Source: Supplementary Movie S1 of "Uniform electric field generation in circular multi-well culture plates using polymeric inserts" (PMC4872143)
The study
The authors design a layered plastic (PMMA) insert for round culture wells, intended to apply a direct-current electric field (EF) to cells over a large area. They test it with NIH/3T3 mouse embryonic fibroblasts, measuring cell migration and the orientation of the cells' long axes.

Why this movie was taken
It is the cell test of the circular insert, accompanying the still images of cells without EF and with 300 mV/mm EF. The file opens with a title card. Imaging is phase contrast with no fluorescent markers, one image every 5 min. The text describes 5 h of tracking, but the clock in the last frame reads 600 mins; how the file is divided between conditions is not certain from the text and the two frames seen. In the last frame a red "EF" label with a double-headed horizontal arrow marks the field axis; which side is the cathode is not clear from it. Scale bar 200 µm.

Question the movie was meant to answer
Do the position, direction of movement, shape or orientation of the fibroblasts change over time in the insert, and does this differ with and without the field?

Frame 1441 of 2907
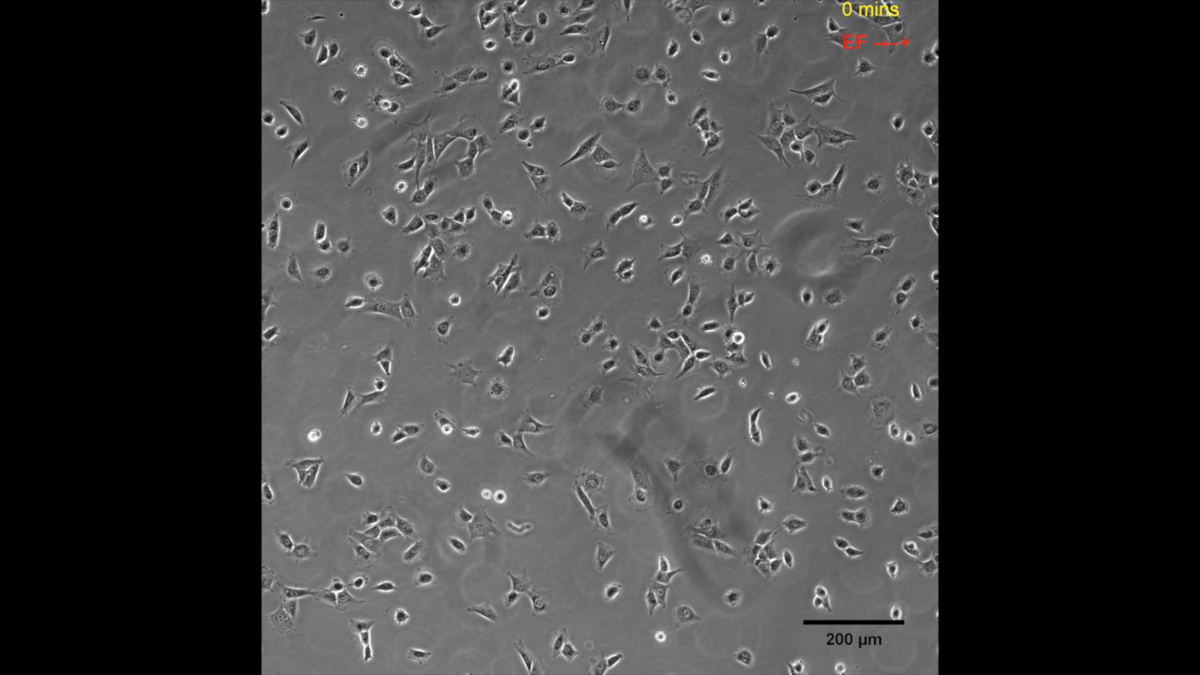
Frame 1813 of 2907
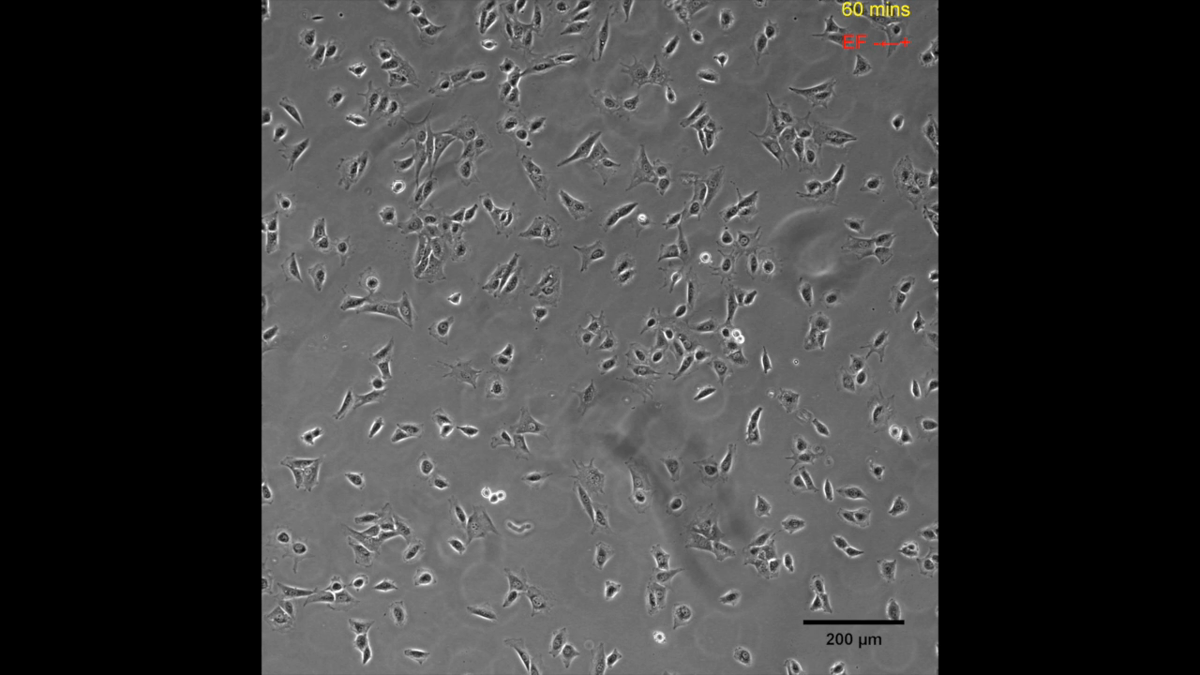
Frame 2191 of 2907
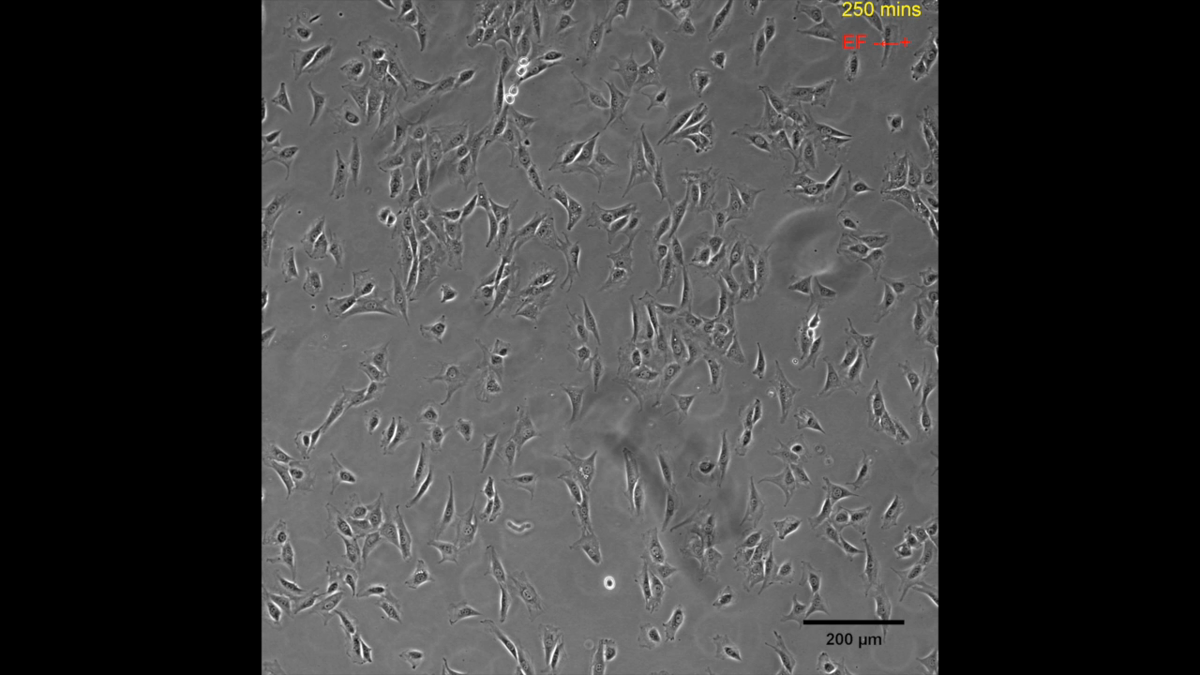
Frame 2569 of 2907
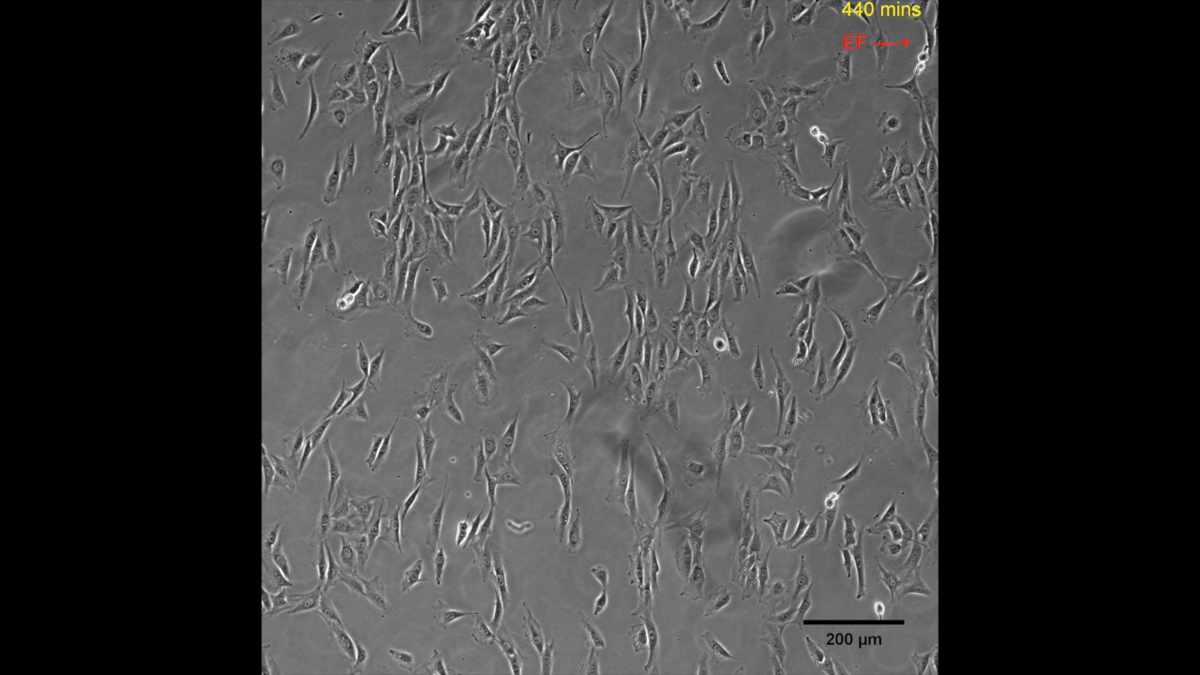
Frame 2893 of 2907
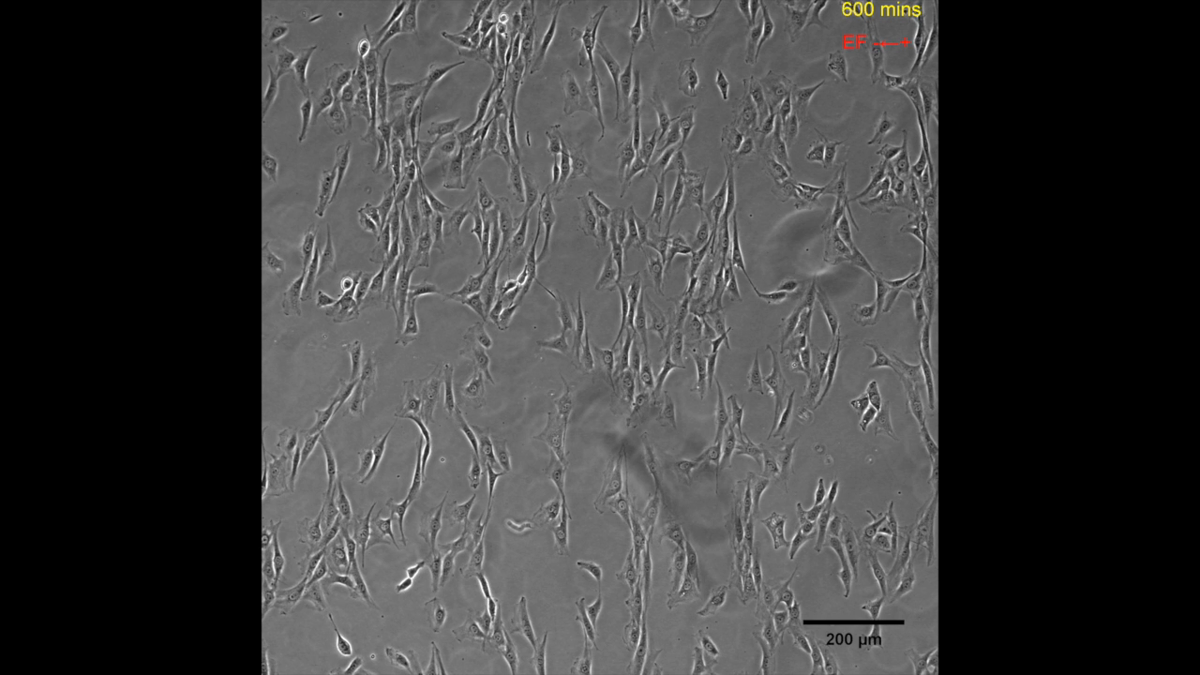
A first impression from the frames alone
Aligned fibroblasts glide broadside: the long flank, not the tip, acts as the front. Seen: spindles lie mostly across the field yet keep moving along it. From 250 to 600 min the drift is about 6 µm/h by the notes' tracking, with little net travel along the cells' own axes and with fixed floor debris staying put. Established: a crawling fibroblast usually leads with a lamellipodium at one end and trails a tail, and perpendicular alignment plus cathodal drift of fibroblasts is reported in other work. Inference: the two long flanks are functionally different, with slow protrusion and adhesion on the cathode-facing flank and retraction on the other. The cell may thus use separate machinery for axis (tip adhesions, stress fibres) and front (one flank). Phase contrast does not prove which flank protrudes.

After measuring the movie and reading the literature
Fibroblasts lying across the field drift sideways
In an electric field, spindle-shaped mouse fibroblasts lying across the field creep towards the negative electrode at about 5 µm an hour (80 of 83 cell bodies followed for four hours moved that way), as already described for the same cell line in 2013; whether their long side is the true front is only partly shown here.

No field-off movie, polarity reversal or actin imaging is available, so what drives the movement cannot be tested here; what can be tested is the movement itself.

The fibroblasts end up lying across the field yet travel along it. The overlay, magnified, reads "− ← +", so the cathode is on the left. Fixed floor debris stays within 0.3 px along the field axis for ten hours. Cells lying across the field creep left at 1.6 µm/h in the first hour and at about 4.5-6 µm/h after four hours. Turning with a tip in front does not explain it: of 616 body-hours in which the axis stayed above 60° at every image, about 585 went to the cathode, at 5.07±0.14 µm/h. Of 83 bodies held so for four hours, 80 did.

The word "glide" needs narrowing. Only 261 of the 616 body-hours were clearly directed along the field. Cells wander along their own axis by nearly as much, and this only averages out. Cells lying along the field move faster than those lying across it, so sideways is the commoner, slower posture.

Is the cathodal flank a front? It gains area while the other loses it, but any translating object does that. With translation removed, the cathodal margin is more restless in 3 of 6 late tests, clearest at 360-600 min (SD 1.81 versus 1.17 µm per 10 min, CI of difference 0.30-0.98, 67 bodies); all 6 point the same way, while the tips differ in none of 6. The first-hour control shows no difference but is small. Against this, margin width, edge timing and mean edge speed show no cathodal excess, outer-flank activity is balanced, and tips may contribute. Early rounded cells also drifted left, so some passive push is not excluded. I give a flank front 75%, leaning on published work. Separate machinery for axis and front is untested.

The source paper plots perpendicular orientation and cathodal directedness as averages, with undirected field-off controls, but I found no flank description in Figs 6 and 7, Table S1 or the text passages read.

The literature settles novelty. A 2013 study of NIH 3T3 cells reports perpendicular cells with a broad lamellipodium along their whole length facing the cathode, and suggests at least two independent pathways. A 2025 study shows the lamellipodium side swapping on polarity reversal. Axis and direction separate under calcium block and in asthmatic fibroblasts. What is left is a margin-fluctuation number from one field.

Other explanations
(1) Stage drift. Against: floor debris fixed to ≤0.3 px in x. <1%.
(2) Brief tip-leading turns. Against: about 585 of 616 body-hours held >60° at every image go cathodal. A turn and return inside 10 min would be missed. About 2%.
(3) Both tips crawl sideways and carry the body. For: tips lie slightly cathodal of or level with mid-body (−0.60±0.21, −0.34±0.28, −0.13±0.10 px at three thresholds), and tip regions also gain area on the cathodal side. Against: mid-flank margin is itself more active in 3 of 6 tests. Not exclusive; some contribution about 35%.
(4) Passive push by flow or electroosmosis. For: early rounded cells drift left, −4.6±1.2 µm/h (27 links, 0-120 min), faster than aligned cells at that time. Against: later rounded-cell links are −1.2±3.9 (n=14); cathodal speed of attached cells builds over 4-5 h; field-off cells under the same pumping have directedness 0.01±0.064 (103 cells), which excludes flow but not electroosmosis. About 7%.
(5) Optical shading or neighbours bias the flank measure. For: late mean profile is brighter on the cathodal flank. Against: first-hour flanks alike, but that control is small. About 15% for the flank part only.

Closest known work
NEAREST: PMC3608730 (2013, opened): NIH 3T3 orient perpendicular and form "a broad lamellipodium extending the length of the cell and facing the cathode"; at 550 mV/mm 92% of 38 paths are cathodal; orientation time constant 40 min; suggests at least two independent signalling pathways. Same cell line, posture, direction, front and nearly the same two-system idea. Left as new: only a margin-fluctuation number at 300 mV/mm in one field of view, and a slower build-up there.
PMC11980103 (2025, opened): 3T3 at 300 mV/mm; area gained on the cathode side in about 4 min, lamellipodium side swaps after polarity reversal. Covers the proposed reversal test, though passages read do not discuss axis.
PMC4598171 (2015, opened): mouse fibroblasts go to the cathode and lie perpendicular; reorientation persists when calcium is chelated or its channels are blocked.
PMC10452584 (2023, opened): bronchial fibroblasts lie perpendicular and go to the anode; asthmatic ones align without directional migration.
PMC12193095 (2025, opened): model of cells aligning perpendicular to their velocity.
PMC2112998 (Erickson and Nuccitelli 1984): could not be opened.

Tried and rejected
First tracking script returned no output; rewritten. Gain/loss maps as proof of protrusion: rejected, translation alone gives them. Bowing, mean image and mean intensity change: no crescent, activity beyond the flanks balanced. Margin width, dark-body offset (0.09±0.15 px) and edge lead-lag (correlations ≤0.09 late): null; edge noise is large, so asymmetry is not excluded. Rounded cells as a passive control: went against the reading early (leftward), too few later. Crowding dependence and full debris list: output truncated, not used. Mobility fit along (8.3, CI 7.7-8.9) versus across the axis (4.8, CI 4.6-5.0 µm/h): cells are slower sideways. Number of individual bodies with the more restless cathodal margin was not computed, only means with bootstrap intervals.

